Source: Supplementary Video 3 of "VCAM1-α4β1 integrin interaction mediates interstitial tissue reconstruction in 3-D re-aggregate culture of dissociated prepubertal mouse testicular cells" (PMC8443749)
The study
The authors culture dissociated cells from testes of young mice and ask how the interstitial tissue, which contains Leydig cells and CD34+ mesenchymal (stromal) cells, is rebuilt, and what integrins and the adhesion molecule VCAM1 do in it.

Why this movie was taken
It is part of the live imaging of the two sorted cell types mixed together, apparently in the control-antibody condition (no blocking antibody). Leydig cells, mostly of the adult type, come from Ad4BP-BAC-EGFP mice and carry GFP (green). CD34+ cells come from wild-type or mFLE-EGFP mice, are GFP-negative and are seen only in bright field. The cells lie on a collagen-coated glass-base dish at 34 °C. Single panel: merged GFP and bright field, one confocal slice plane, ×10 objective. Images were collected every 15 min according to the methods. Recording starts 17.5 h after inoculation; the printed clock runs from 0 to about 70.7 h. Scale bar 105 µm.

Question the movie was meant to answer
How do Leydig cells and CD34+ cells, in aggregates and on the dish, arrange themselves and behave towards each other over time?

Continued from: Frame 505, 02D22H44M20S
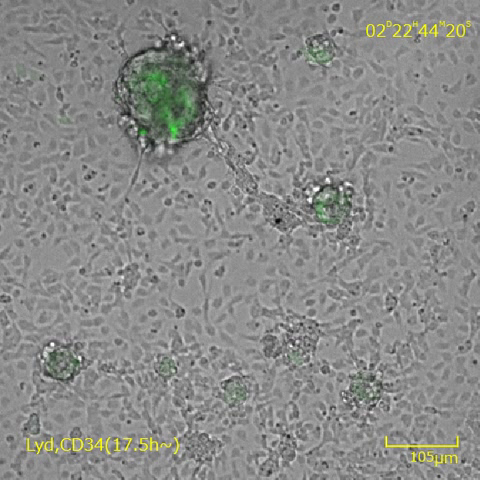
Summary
Leydig cells and GFP-negative cells, probably mostly CD34+ stroma, build a two-part tissue. Leydig cells cohere into aggregates, while stromal cells spread on collagen and border or link them. Core-and-rim order was present at clock 0 (17.5 h after plating). Until about 22 h, aggregates crept, rounded and loosened reversibly, and their Leydig cores stayed separate even when neighbours touched. From about 21 h, GFP-positive cells on the largest aggregate's far flank flattened onto the dish; between 24.7 and 25.2 h this margin released and jumped 20 µm inward, while the core moved steadily toward the chain across a GFP-positive bridge. By 27.7 h the GFP of the largest aggregate and the three chain members was continuous, and the lobes broadly merged by about 36 h. This body lost its waist by 40.7 h and was nearly round by 70.7 h, as expected from cohesion and cortical tension. Meanwhile surrounding stroma drifted toward it, about 1.3–1.9 µm/h in the first 36 h and almost none by the end. Spindle cells lined up end-on to its flank, most clearly at about 36–48 h. GFP-negative strands aligned behind it from about 31 h, then alternated between cord and meshwork before narrowing into a cord toward a neighbouring aggregate. That neighbour and the other outlying aggregates never fused with it.

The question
Partly answered. Leydig cells group inside aggregates, fuse with nearby Leydig cores and round up. GFP-negative cells stay mainly around them, as a monolayer on the dish and as a cord, and show net movement toward the largest aggregate. Clock 0 and 9 h 14 min show separate cores with rims; 1 d 1 h 44 min, rear release and first joining; 1 d 12 h 14 min, fusion and aligned strands; 2 d 22 h 44 min, the rounded body and cord. A review from the authors' group, which describes this study, reports CD34+ cells extending thin processes toward Leydig–CD34+ aggregates and entering them, and less of this when VCAM1 is blocked (PMC9455925). This movie supports approach and alignment, but does not resolve single cells entering. Rim identity is uncertain: CD34+ cells are unlabelled, and a companion culture of Leydig cells alone forms a similar GFP-poor rim. Early sorting preceded recording. Whether stroma or the Leydig cells' own traction drives the joining is unresolved. The companion antibody movies cover only the first day of culture, before the fusion seen here, so this movie says nothing about integrins or VCAM1 in fusion.

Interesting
1. Rear release before joining. The largest aggregate's far margin spread with spikes, then snapped back within one 30-min step after hours of steady core movement toward the chain. That order suggests tension along the GFP-positive bridge against a failing rear attachment. The motion is clear, the force is inferred; cutting the bridge, or traction microscopy, would test it.

2. A late pale border and sheath. After about 55 h, GFP becomes patchy and withdraws from the large body's smooth outline, which flattened GFP-negative cells seem to wrap. CD34+ cells may be enveloping or entering it, or marginal Leydig cells may be dimming. Confidence is low: GFP falls by roughly half or more in the aggregates, probably by bleaching, and a different slice level could mimic this. Labelled CD34+ cells in 3D, plus staining for CD34, Leydig enzymes and laminin, would test it.

3. A cord that moves its knot more than the aggregate. The stromal cord condenses and its loose patch shifts by tens of micrometres, yet the smaller aggregate moves little and its point is reversible. Leydig cohesion or collagen anchorage may resist the pull. Tension is inferred; laser-cutting the cord and measuring recoil would test it.

The merged body's small footprint needs no cell loss: four near-spherical cores with the measured sizes would round into a cross-section of about 15,000 µm², close to the 13,700–14,200 µm² seen at 47–54 h.

